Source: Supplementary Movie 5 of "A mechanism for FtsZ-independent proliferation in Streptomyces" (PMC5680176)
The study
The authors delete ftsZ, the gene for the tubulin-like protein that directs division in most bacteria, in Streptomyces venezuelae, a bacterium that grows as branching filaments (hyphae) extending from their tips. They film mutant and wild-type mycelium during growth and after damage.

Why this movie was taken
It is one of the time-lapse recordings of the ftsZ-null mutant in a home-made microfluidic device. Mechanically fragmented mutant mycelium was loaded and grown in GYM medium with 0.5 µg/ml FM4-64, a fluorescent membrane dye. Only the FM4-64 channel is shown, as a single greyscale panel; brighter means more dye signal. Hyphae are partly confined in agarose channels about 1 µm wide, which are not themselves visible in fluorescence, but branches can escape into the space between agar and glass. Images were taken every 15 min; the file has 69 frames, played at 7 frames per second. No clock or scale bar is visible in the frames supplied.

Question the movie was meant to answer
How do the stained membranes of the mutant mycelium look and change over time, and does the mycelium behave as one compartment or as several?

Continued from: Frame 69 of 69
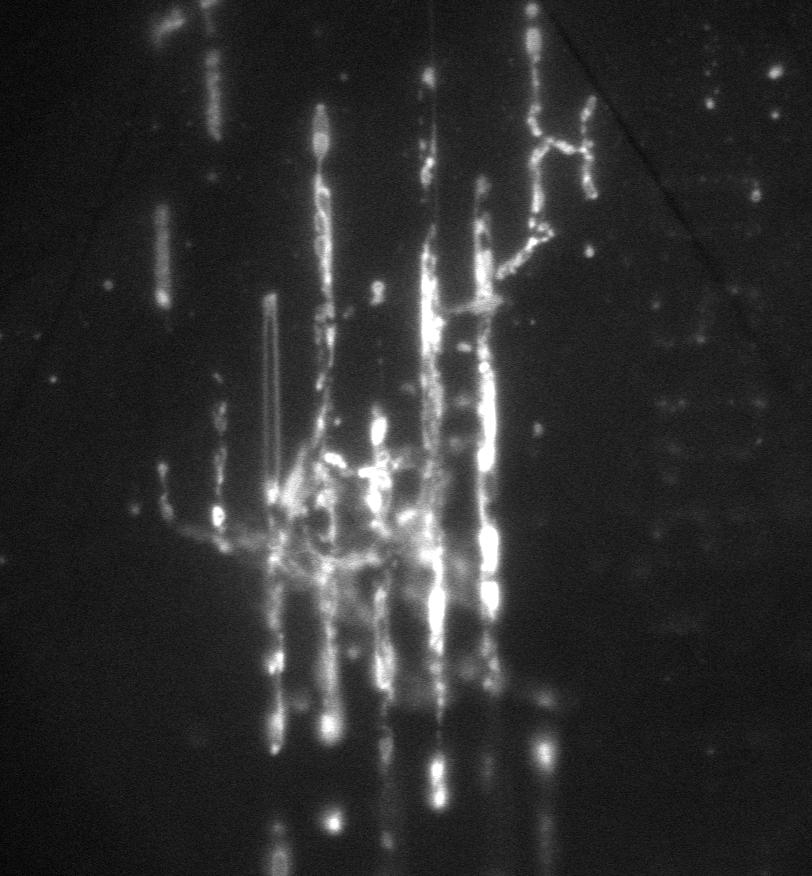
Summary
Streptomyces hyphae elongate at their tips and branch by setting up new tips. FtsZ-dependent cross-walls normally limit how far damage spreads, but this mutant lacks them. At 0 h two short limbs with smooth FM4-64 outlines and their own rounded ends lay beside damaged, apparently inactive hyphae. Both grew at their tips and crossed, a lateral branch appeared at roughly 3¼ h, and there were several active tips by 6¾ h and about a dozen by 9 h, so growth spread over more and more tips.

At 11 h, within one 15-minute interval, FM4-64 flared at distant places, tips stopped on all branches and hyphae narrowed by about 7%, probably through loss of turgor. From 11¼ h stained material escaped into the channel beside two side branches. Membrane outlines began collapsing by 12¼ h and most were gone by 13¼ h. Bright-field images of the same mycelium show that dense contents outlasted the arrest by about two hours, drained branch by branch between about 13 and 13¾ h, and left ghosts with the old shape, so the walls probably remained. Until 17 h, membrane rearranged along the channels as tubes, beads and plugs. The trigger of the arrest was not visible.

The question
The movie answers this partly. The membrane part is clear: FM4-64 gives smooth, continuous outlines without convincing cross-walls during growth (frames 10–44), flares in patches (frame 45), then breaks into threads, vesicles and plugs (frames 50–69). Wild-type hyphae from the same study show cross-walls as bright bars, so walls like those would probably have been seen away from overlaps.

The regrown mycelium behaves most like one compartment for pressure, because distant branches stop within one interval and no sealed segment survives. In the wild type a similar flare ends at a cross-wall and hyphae beyond it persist. A stress on the whole device is unlikely, since a second mutant mycelium, apparently in the same run, kept growing until about 12½ h and then failed in the same way. Three limits remain: cytoplasmic flow was not imaged, branches emptied at different times, and fine membranes could be missed. In S. coelicolor lacking ftsZ, cross-membranes partition hyphae (PMC4909990); if this species makes them, they did not save this mycelium.

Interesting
1. The founding limbs grew beside an apparently dead fragment. If they were once connected, the living part resealed without FtsZ, perhaps by membrane closure followed by wall repair. This is a guess, because their bases were hidden. Laser-cutting hyphae that carry cytoplasmic GFP and a fluorescent wall label would test it.

2. At arrest, bright FM4-64 masses appeared at the leading channel tip and in the long lower hypha (frame 45), and the first escaping material lay at two side branches crossing the damaged hypha's channel (frames 46–48). Young tips, with the newest wall, could be where rupture starts, but bright masses also lay far from tips and the leaks followed the arrest, so confidence is low. Imaging every few seconds with cytoplasmic GFP and propidium iodide would show where leakage begins; lower dye and light doses would test imaging stress.

3. Pressure, membrane and dense contents seem to have been lost in that order: arrest at 11 h, membrane collapse from 12¼ h, pale hyphae from about 13 h. Large contents such as chromosomes may stay as a gel within the wall after the membrane fails; I am moderately confident of the order, not the cause. GFP with a DNA stain would show what leaves when.

4. After death, membrane formed smooth tubes and chains of rings within channels (frames 59–69). Release from the wall probably lets it round up and pearl; I am moderately confident. Simultaneous wall and membrane labelling would test this and check whether any rings contain wall.

